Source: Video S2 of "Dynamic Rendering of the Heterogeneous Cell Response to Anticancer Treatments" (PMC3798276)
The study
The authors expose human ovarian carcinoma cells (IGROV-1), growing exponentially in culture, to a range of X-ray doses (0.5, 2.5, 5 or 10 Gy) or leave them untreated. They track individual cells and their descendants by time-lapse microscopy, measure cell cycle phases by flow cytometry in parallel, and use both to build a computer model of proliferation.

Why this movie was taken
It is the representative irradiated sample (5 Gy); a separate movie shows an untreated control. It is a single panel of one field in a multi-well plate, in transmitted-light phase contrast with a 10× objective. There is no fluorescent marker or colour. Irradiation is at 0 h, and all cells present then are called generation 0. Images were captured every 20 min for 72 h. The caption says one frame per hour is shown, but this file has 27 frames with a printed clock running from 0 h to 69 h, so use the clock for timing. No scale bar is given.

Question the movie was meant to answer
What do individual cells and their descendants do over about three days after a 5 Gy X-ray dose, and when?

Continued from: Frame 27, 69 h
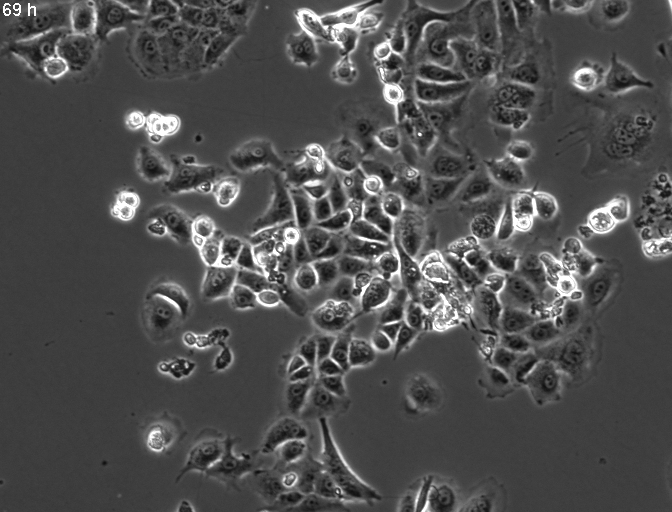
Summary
Radiation-damaged cells can pause for repair, divide, leave mitosis undivided or die; known checkpoint signalling (ATM/ATR, Chk1/Chk2) controls the pause, but phase contrast shows only the outcomes. Generation 0 begins as compact epithelial islands. By 2-5 h, a few apparently ongoing divisions finish and one small cluster collapses. Mitotic rounding then almost stops, eases from 7-10 h and surges at 13-16 h, compatible with release from G2 delay. Most new daughters flatten by 18-23 h, while two more groups die together at 16-18 h.

From about 26 h, division, prolonged interphase and mostly scattered death run side by side. Many descendants survive: the central island persists, receives migrating cells and expands between 34 and 69 h. One cell leaves mitosis by 21-23 h with about three nuclei and survives to at least 34 h. From 37 h, prolonged rounding, many-lobed bodies and large cells with several nuclei suggest faulty mitosis, probably from inherited chromosome damage. Among the upper-left giants, one original cell stays undivided until about 64-66 h and then probably divides; two daughters beside it, born by 16 h, spread without visible division for at least 40 h.

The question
Partly answered. After 5 Gy, many generation 0 cells divide around 13-16 h. Their descendants then diverge: some divide again, some enlarge with little or no division, and others die or apparently fail mitosis through 69 h. The 0, 10, 16 and 23 h frames show the lull, burst and reattachment; 34 h shows mixed fates; 50, 58 and 69 h show continuing division, death and probable multinucleation. The untreated movie shows steady divisions from the first hours with no such lull, and its cell-covered area grows about fivefold in 70 h against about 1.8-fold here, so the dose probably delays and reduces proliferation. That field began less crowded (13% against 30% covered), and it too contains giant cells and a cell that stays bright and round for a day, so neither sign alone means radiation damage. Most lineages cannot be followed after about 23 h because frames are 2-3 h apart and cells migrate, but isolated ones can: two lower-left daughters born by 13 h stay undivided to 58 h, then one probably dies. Without a cycle marker, I cannot establish checkpoint arrest, its phase or how much death radiation caused.

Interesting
1. Neighbours die together by 2 h and at 16-18 h while nearby islands survive, and two daughters that had left one doomed group lived on just outside it. Local stress or death signals could explain this; so could shared ancestry, since sister fates matched regardless of proximity in cisplatin-treated colon cancer cells (PMC6299096). The clustering is clear, its cause unknown. Compare several control fields, using lineage barcodes, a caspase reporter and replated mixed clones.

2. Large cells may re-enter division after more than two days, and possible multinucleate cells may form many-lobed mitoses (50 and 69 h), as if failed cytokinesis feeds later failure. A late giant division is probable and multinucleation well supported; multipolarity is only suggestive. Image labelled histone, centrosomes and a FUCCI cycle reporter every few minutes, then measure DNA content.

3. Rounding is often reversible: the upper-left island contracts by 10 h and regains broad lamellae by 34 h, some single cells respread undivided, and one body rounded for about 20 h still spreads into attached cells. Temporary adhesion loss could mimic mitosis or death when fates are scored. I am confident in the recovery, not its mechanism. Combine adhesion and myosin reporters with mitotic and viability markers, with and without myosin inhibition.

